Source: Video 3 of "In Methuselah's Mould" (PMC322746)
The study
The article is journalism, not a single experiment. It interviews several researchers about ageing and lifespan. The clips come from Kenyon's laboratory, which studies how genes affect ageing in the nematode Caenorhabditis elegans, including daf-2, which encodes a receptor similar to those for insulin and IGF-1.

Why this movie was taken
It is one of four clips showing normal worms and daf-2 mutants at day 1 and day 13 of adulthood. This one shows normal (wild-type) worms at day 13. It opens with a blue title card reading "WILD-TYPE ADULTS DAY 13", followed by a single-panel view of worms. No fluorescent marker or stain is mentioned; the yellowish image looks like ordinary transmitted light, but the imaging method is not stated. Day 13 is the age of the adults, not a recording time. Frame interval, playback speed, magnification, temperature and scale are not given.

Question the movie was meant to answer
What do wild-type worms look like at day 13 of adulthood, and how much, if at all, does each one move?

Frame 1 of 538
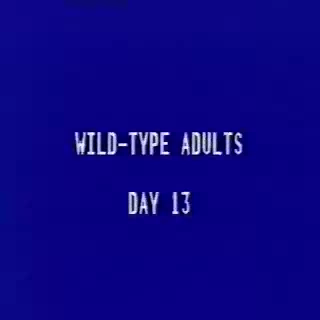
The system is the ageing adult body of wild-type *C. elegans*, about a millimetre long and, as an adult, built almost entirely of cells that no longer divide, so worn muscle, gut or skin cells are not replaced. A worm crawls when motor neurons drive waves of contraction along its dorsal and ventral body-wall muscles, which pull on a flexible cuticle held taut by internal pressure. A separate muscular pump, the pharynx, crushes bacteria and passes them to the intestine, which also stores fat and makes yolk.

In wild-type worms, the DAF-2 receptor responds to insulin-like peptides and, through a kinase cascade, keeps the transcription factor DAF-16 largely out of the nucleus, which limits stress-resistance and maintenance genes. Other work shows that lowering DAF-2 activity roughly doubles lifespan. By day 13, wild-type worms are typically near the middle to late part of their lives, with disordered muscle, altered neuromuscular signalling and declining movement. This clip tests that decline by asking which animals still move, and with which body parts.

The title card establishes only genotype and age, "wild-type adults, day 13"; no worm is visible yet, so their posture, movement and survival remain unknown.

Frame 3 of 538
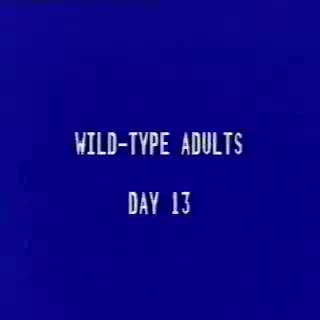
The worms have not yet come into view: the title card still stands, so this interval carries no evidence about how day-13 wild-type adults hold themselves, move or survive, and the absence of motion here says nothing about paralysis or death.

When the animals appear, stillness will need careful reading. In other studies of ageing *C. elegans*, spontaneous crawling usually fades before the animal dies, and many old worms that lie still can still swing the head or respond to a touch. A motionless body could therefore mean failing body-wall muscle, weakened motor-neuron output, a resting animal or a dead one, and small head or pharyngeal movements would be the most useful sign of life.

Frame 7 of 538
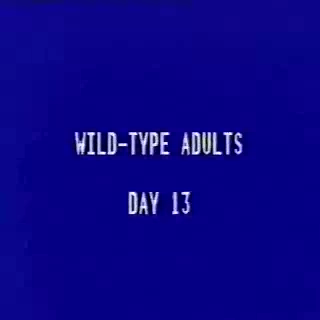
The day-13 wild-type worms are still out of sight behind an unchanged title card, so this interval neither supports nor weakens any idea about their muscle, nerves or survival.

The label does set one limit on what can be concluded later. Same-age worms do not decline in step: in other studies, genetically identical *C. elegans* raised together differ widely in how long they keep crawling and when they die, probably because small chance differences in tissue damage, stress responses and bacterial infection build up over adult life. A mix of moving and still animals on one plate would therefore fit normal ageing and would not require genetic differences between them. The effect of *daf-2* can be judged only against the companion clips, since this one contains wild-type animals alone.

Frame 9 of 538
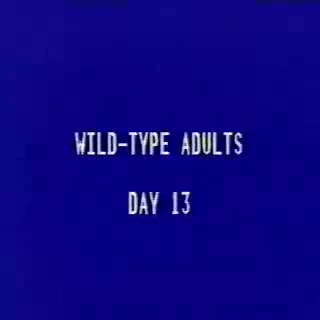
The day-13 wild-type worms remain unseen, because the title card has not changed, so this interval tells us nothing new about their muscle, nerves or survival.

When they do appear, the part of the body that moves may help locate the fault. In *C. elegans*, the muscles of the head and neck receive input from motor neurons of the nerve ring, with some from the ventral cord, whereas those along the rest of the body are driven by ventral cord motor neurons. An old worm that swings its head but cannot send a bend backward would therefore still have working head circuits and some contractile muscle, while propagation along the body had failed. Other work on ageing worms finds that motor-neuron function begins to decline before muscle contraction does, so such an animal would probably have a weakened neural drive as well as worn muscle, though transmitted light alone could not separate the two.

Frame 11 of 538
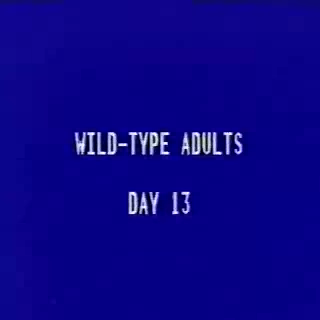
The day-13 wild-type worms are still hidden behind the unchanged title card, so their movement, posture and survival remain unknown.

Once they appear, their internal texture may be as informative as their motion. In other studies, the wild-type hermaphrodite intestine goes on making yolk after egg-laying has ended. Pools of yolk build up in the body cavity while the intestine itself wastes, and the gonad shrinks and breaks up. Unfertilised oocytes can also replicate their DNA repeatedly and swell into masses in the uterus. In transmitted light, such changes could make an old body look patchy or uneven, although at low magnification the individual tissues would probably be hard to tell apart. An animal could therefore look degenerate inside yet still be alive, so appearance and movement should be judged separately.

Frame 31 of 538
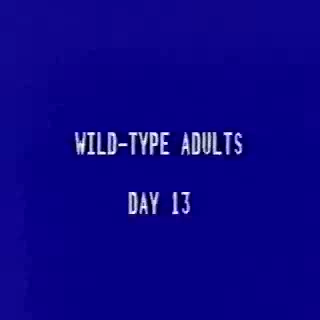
The day-13 wild-type worms are still out of view behind the same title card, so this stretch adds no evidence about their movement, posture or survival.

Posture will be worth reading alongside motion once they appear. A live worm holds its bends because body-wall muscle keeps some tone against a cuticle stretched by internal pressure, and a crawling worm constantly renews those bends from head to tail. In other studies, ageing *C. elegans* lose muscle mass while the cuticle thickens and wrinkles and the body softens. An animal lying straight or in a slack curve would therefore probably have lost muscle tone or neural drive, whereas one that keeps a sinusoidal shape without advancing could simply be resting. Posture alone could not settle whether a worm is alive, since a dead one may keep its last shape for a time.

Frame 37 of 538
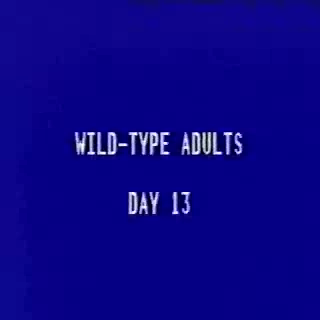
The day-13 wild-type worms are still hidden behind the same title card, so this interval adds no evidence about their movement, posture or survival.

The label counts days of adulthood, and that is the period that matters for this pathway. In other work, lowering *daf-2* activity only once worms were adults still extended life, whereas lowering it only during larval development did not. Intestine and neurons are among the tissues in which the pathway influences the lifespan of the whole animal, so its effects are not confined to the cell where the receptor acts. Any frailty seen here would therefore probably reflect maintenance that normal DAF-2 signalling held down through adult life, along with accumulated damage, rather than a body built poorly in the larva. This clip alone cannot test that.

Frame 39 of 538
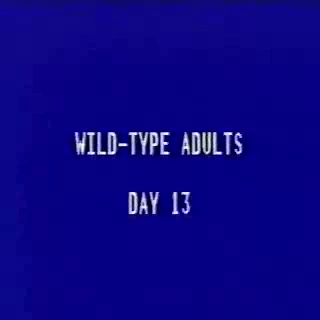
The day-13 wild-type worms are still hidden behind the same title card, so this interval adds nothing about their movement, posture or survival.

One further cause of frailty to keep in mind is the worm's food. In other studies, the pharynx of wild-type *C. elegans* pumps more slowly with age, and the *E. coli* it once crushed can survive, invade the pharyngeal tissue or pack the gut. Some animals die fairly early with a swollen, infected pharynx, while others die later with a shrunken one, and worms fed bacteria that cannot divide live longer. An inactive animal here could therefore be infected or poorly fed as well as worn in muscle and nerve. Low-magnification transmitted light would probably not distinguish these causes.

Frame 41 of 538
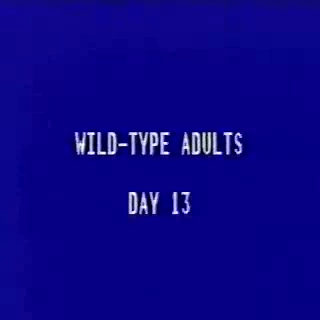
The day-13 wild-type worms are still hidden behind the same title card, so this interval adds nothing about their movement, posture or survival.

My first note placed these animals near the middle to late part of life, but that depends on a temperature we are not given. *C. elegans* does not regulate its body temperature, and in other studies wild-type adults live roughly two to three weeks at 20 °C but clearly less at 25 °C. The effect is not only faster chemistry, because thermosensory neurons and a cold-sensitive channel, TRPA-1, also adjust lifespan through signalling. Day 13 is therefore a calendar age. The same label could describe worms in moderate decline or the last survivors of a cohort, and how frail they look could partly reflect how warm they were kept.

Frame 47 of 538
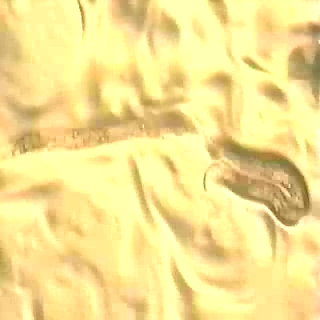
A day-13 wild-type body is probably now in view: a dark, dense form with a rounded outline, lying on furrowed agar or bacterial lawn. It is far too short and broad for an extended *C. elegans* adult, and a pale line runs along its middle, so the worm is probably folded into a hairpin with two stretches of body side by side. A coil like this could come from unbalanced dorsal and ventral muscle tone, from poor neural control of bending, or simply from a resting or dead animal. The line could instead be the gut of a single shortened body. From one end of the form a fine curved thread runs out, which may be the edge of a paler head or tail or a separate small larva.

The straight, granular band beside it may be a second, slack worm or its remains, but could also be a ridge of bacteria. The curved furrows might be old crawling tracks, though they don't show who made them or when.

Neither form visibly moves, but the worm has been on view too briefly to judge paralysis or death.

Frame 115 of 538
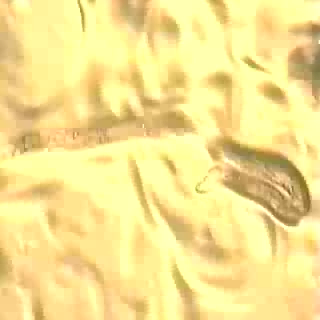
The old worm is alive and bending one pale, tapering end of its body, so opposing muscles and their neural drive are probably working there. The fine thread is best read as the outline of that end: it joins the dark trunk as one continuous contour, and when the tip swings back, both edges of a narrow cone appear. The end starts curved away from the folded-back stretch of body, swings back (around frame 70), curves away again (90–104) and is returning as the interval closes. Reversals like these, always from the same base, are hard to explain by drift or drying, and a separate larva would not share the trunk's outline. The end could be a head, pale because it holds the clear pharynx while the gut behind it is packed with light-blocking granules, or a tail.

The trunk is not quite still. Grain in the arm that carries the mobile end shifts about a tenth of a body width toward that end, and grain in the far arm shifts slightly toward the fold, while the agar holds still. The body may therefore be starting to feed round its own fold, as a crawling worm's body does when each bend stays put on the agar. The granular band shows no convincing motion.

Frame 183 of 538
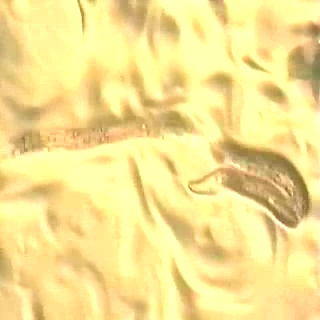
The old worm swings its mobile end through another full cycle, so muscles on opposite sides probably still contract and relax in turn under neural control. The end first bends slightly toward the far arm, then curves away (around frame 152), then returns to nearly its earlier position. A clear, rounded patch with a darker centre shows at the base of this end, just in front of the dark gut. That is where the terminal bulb of the pharynx and its grinder would lie, so the end is more likely a head than a tail, though the picture is too coarse to be sure and pumping cannot be resolved.

The trunk also moves, very slowly. Grain in the far arm slides about a sixth of a body width toward the fold and grain in the head's arm slides about a tenth toward the head, while the fold hardly shifts. In crawling *C. elegans*, bends stay nearly fixed on the agar while the body passes through them, so this probably is a trace of forward movement. It is very small beside the head swing, which fits head circuits outlasting effective drive or force in the body, though the worm may simply not be attempting to crawl faster. The granular band still shows no convincing movement.

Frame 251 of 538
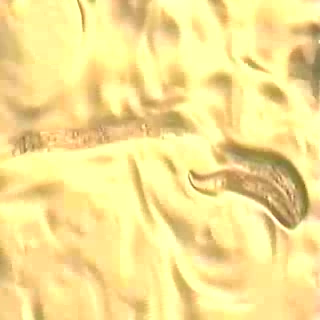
The worm swings its mobile end through another full reversal, so muscles on opposite sides still take turns shortening. The tip starts bent toward the folded-back stretch of body, straightens, tips slightly the other way, then curls back more deeply than before. Returning past its starting bend looks like renewed contraction, not slack tissue springing back to rest.

The sharp change from a pale, tapered end to granular, dark trunk fits the pharynx meeting the intestine, and the clear patch just in front of that boundary still fits a pharyngeal bulb, so this is probably the head. In other work, SMD motor neurons drive head bending, while RME neurons release GABA and limit its depth (PMC4854516). Those circuits are probably still working here.

The far arm slides about another eighth of a body width toward the fold, but the head's arm hardly advances, so most of that length seems to be taken up at the fold, which bulges slightly outward. The hairpin does not open. Weak coupling between head and body, feeble trunk muscle or simply no attempt to crawl could each explain why vigorous head swings bring so little progress. The granular band stays still.

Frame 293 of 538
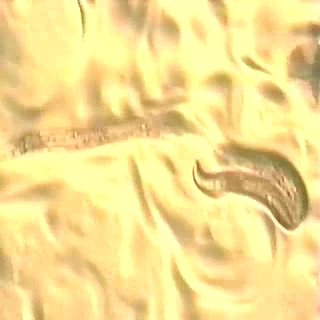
The old worm is deepening the bend of its probable head slowly and in one direction, so muscle on the inner side of the curve is probably shortening further or holding tension while the opposite side stays relaxed. The tip rises and draws back toward the far arm without the reversal seen earlier. Such a sustained bend needs continuing calcium-driven contraction, probably kept up by excitatory acetylcholine input while GABA relaxes the opposing muscle, as known from other work. The tip now looks sharply pointed, as a tail would, but a tapered head bent over and seen in profile can look the same, and the clear patch in front of the gut still favours a head.

The bend is no longer confined to the pale end. The front of the gut-filled trunk behind it is being pushed outward, so the curve is spreading back, probably through neck and trunk muscle supplied partly by the ventral cord. The far arm slides about another eighth of a body width toward the fold, while the head's arm makes almost no advance. The granular band shows no convincing movement.

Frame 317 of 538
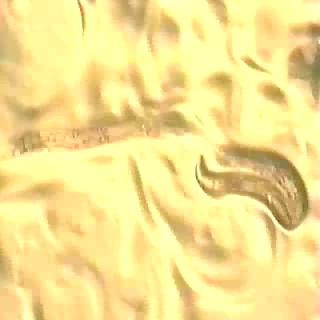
The worm goes on curling its probable head at a slow, nearly even pace, so muscle on the inner side is probably still shortening. The tip advances about a quarter of a body width alongside the far arm over the interval, with no return swing. In other work, *C. elegans* motor neurons release transmitter in a graded way, which lets muscle hold a posture or creep further into it. A weak drive, or slow contraction in old muscle, could give the same result, and with the frame interval unknown, the true speed can't be judged.

The end bends sideways without clearly shortening. If it were the tail after all, that would argue against the posterior contraction of defecation, which draws the body together lengthwise.

The front of the gut-filled trunk is carried further outward with the bend, so the neck region is taking part. Its grain barely moves lengthwise in this short interval, so the worm makes almost no headway, and the granular band shows no convincing movement.

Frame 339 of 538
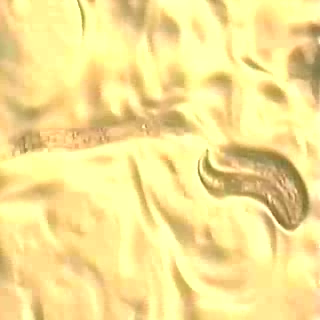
The worm curls its probable head further in the same direction but less evenly than before, so the muscle on the inner side of the bend may be driven in bouts while holding its tension between them. The pointed tip first rises slightly alongside the far arm, pauses, then moves more quickly inward over the last part of the interval.

In other work, *C. elegans* body-wall muscle fires calcium action potentials, and bursts of them can add together into a stronger contraction. Intermittent bursts from motor neurons could produce such a pause and advance, and slow calcium removal in old muscle could help hold the bend, but both are guesses here. Passive springing back fits poorly with a bend that keeps tightening.

The front of the trunk now lies in a curve opposite to the fold, so the body makes a shallow S, with the head bend at one end and the hairpin at the other. Two opposite bends along one body are what a crawling wave needs, but little sliding shows in this interval. The granular band remains still.

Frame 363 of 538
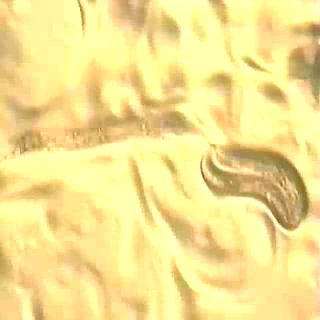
The worm closes its bend until the mobile end lies almost alongside the other arm of its folded body. The inner-side muscle has probably shortened further, since the tip moves fastest early in the interval, reaching the end of the other arm, then only creeps as the pale gap between the two narrows a little more. No return swing follows.

The slowing may mean that the neural drive has levelled off and the muscle is simply holding its tension, or that the neighbouring body now blocks the bend. A passive pull also becomes more plausible here than I allowed in the last note: worms on agar are wrapped in a thin water film, and its surface tension could draw two nearly touching stretches of body together. An old worm with weak muscle might struggle to peel them apart, but that is a guess; a later reversal would show that it can.

The trunk slides very little in this interval, the hairpin stays closed and the granular band stays still.

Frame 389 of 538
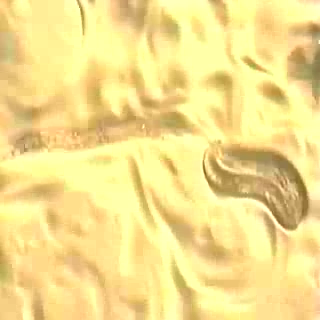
The worm holds its bend almost closed and tightens it only slightly. The tip creeps past the end of the other arm and ends just beyond it, while the outer edge of the mobile end shifts inward by a similar small amount. The inner-side muscle is therefore probably keeping its tension with little further shortening. The slide suggests the neighbouring body has not fully blocked the bend, as I proposed, although pull from the water film could produce the same slow creep.

The apparent contact with its own body brings no withdrawal. In other work, light touch to the nose of *C. elegans* activates sensory neurons including ASH, OLQ and IL1, which can trigger backing or a head jerk. If this is the head, as seems likely, that response may be weakened by age, or the contact may be too gentle.

The trunk resumes its slow feeding round the fold: the far arm slips slightly toward it and the head's arm slightly away, each by less than a tenth of a body width. The granular band shows no convincing movement.

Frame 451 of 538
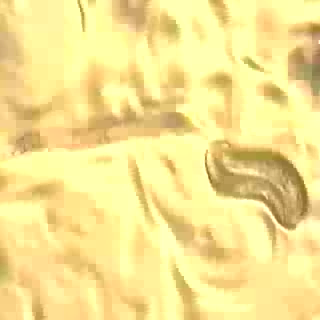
The worm keeps curling its probable head slowly in the same direction, so inner-side muscle is probably still under tension and shortening a little. The extreme tip rounds over first, then forms a small hook that reaches across the end of the other arm, while the outer edge of the bend draws slightly inward. No return swing follows. The tip now bends more sharply than the region behind it, which makes pull from the water film a less complete explanation: a film could press the two arms together, but local muscle shortening better explains the hook.

The trunk follows, though very slowly. Grain in the head's arm slides about a sixth of a body width toward the head, and grain in the far arm slides about half as far toward the fold, while agar beside them stays put. The body is probably passing forward through its own fold. In other work, *C. elegans* reorients with an omega turn, in which the head curls deeply toward the body and the trunk follows it round. This could be a very slow or stalled version of that, or only a weak forward drive pushing the head over the tail end.

The granular band stays still; its fading grain is a compression effect, not tissue change.

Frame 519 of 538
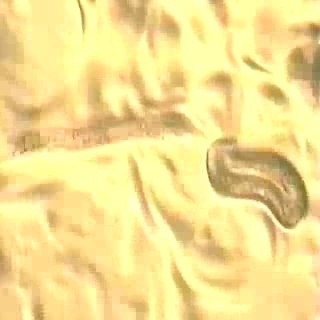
The worm pushes its hooked tip further across the other arm, and the trunk behind it keeps advancing. The tip hardly moves at first, then late in the interval extends further over the far arm, while the outer edge of the bend draws in very slightly. Grain in the head's arm slides about another sixth of a body width toward the head. The tip may therefore be carried forward by the trunk as well as curled by its own muscle, so continued shortening on the inner side is not the only explanation. Its changing outline is too affected by compression to show whether it is pressed flat by the water film.

The worm has not reopened this bend since its earlier swings, so whether it still has the strength or drive to do so is untested. Other work finds that motor drive and muscle both weaken with age, with transmission from motor neurons failing first (PMC9381905), and either could produce such slow, one-sided movement.

The fold stays closed and in place on the agar while the body creeps through it. This animal is alive and barely crawling. The granular band shows no convincing movement, and may not be a worm.

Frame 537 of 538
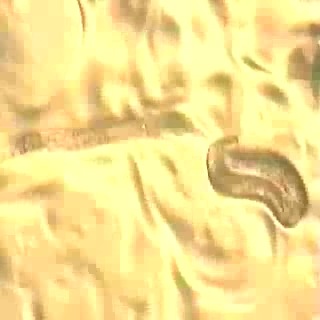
The old worm holds its closed bend with no clear further movement, so the muscle on the inner side is probably keeping a steady tension, or the end is simply resting against the other arm. The hooked tip stays where it was, and the small differences in its outline come with an image refresh.

The clip ends with the bend unreopened. The early reversals remain the best evidence that this day-13 animal is alive, with working nerve and muscle at one end, probably the head. The trunk's contribution was much smaller: over the clip its two arms slid in opposite directions round a nearly fixed fold, by roughly half to three-quarters of a body width. Such weak progress fits age-related loss of motor drive or muscle force, but without a touch test an unwillingness to crawl can't be excluded, and a bending head might also drag the body behind it a little.

The granular band stays still. One certain animal cannot represent the cohort, and the effect of *daf-2* needs the companion clips.

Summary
A worm bends when motor neurons excite muscle on one side while the opposite side relaxes, and internal pressure keeps the body stiff. It crawls when bends pass back along the body, so that each bend stays nearly fixed on the agar while the body slides through it. In ageing wild-type *C. elegans*, other work shows that motor drive and then muscle decline (PMC9381905), under normal DAF-2 signalling that limits maintenance.

The title card fills frames 1–45, and a folded adult is in view from frame 46. To about frame 251 its pale, tapered end swings and reverses, so opposing muscles probably still work. A clear patch just in front of the gut, like a pharyngeal bulb, makes this probably the head. From about frame 235 that end curls only one way, nearly closing against the other arm by 363 and hooking across it by 451. It then holds almost still apart from a last small advance after about 500.

The trunk takes part, weakly. The bend spreads into the front of the trunk between about 183 and 339. Throughout, the two arms slide in opposite directions round a nearly fixed fold, by roughly half to three-quarters of a body width, toward the probable head.

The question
The movie answers partly. One day-13 wild-type worm looks dark, granular and tightly folded. It is alive: its probable head reverses its bend (46–251), then curls slowly and stays closed. Its body probably creeps forward through the fold, but by less than one body width in the whole clip, and the fold never opens. In another study's scale, the frailest worms move only head or tail and do not travel (PMC5770877); this animal is close to that state.

The straight granular band shows no convincing movement from 46 to 537; it may be a second worm, alive or dead, or remains or debris. "How much does each one move" is therefore answered for one certain animal only. Without a time scale, speed is unknown, and without a touch test, inability cannot be separated from inactivity. In the companion clips a day-1 wild-type worm and a day-13 *daf-2* worm both crawl across the field, a clear contrast, but with so few animals this cannot measure the effect of *daf-2*.

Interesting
First, reversals give way to a one-sided bend held to the end. This could mean a failure of alternation between opposing muscles, slow muscle relaxation, water-film adhesion, or a very slow turn in which the head curls over the tail end. I am confident of the sequence, but not its cause. Calcium imaging of muscle on both sides, and repeating it in liquid, would separate these.

Second, the body creeps through its fold far less than the head swings. Motor drive or coupling may fade along the body, trunk muscle may be too weak, or the bending head may simply drag the trunk. I am confident that the arms slide, but only moderately that this is forward crawling. Higher magnification would confirm the head; optogenetic stimulation of muscle, compared with stimulation of motor neurons, would locate the fault.

Third, the motionless granular band may be a dead or paralysed companion, which would suggest uneven ageing among worms of one age. Confidence is low. Touch tests, a viability dye and tracking individuals from day 1 would test it.

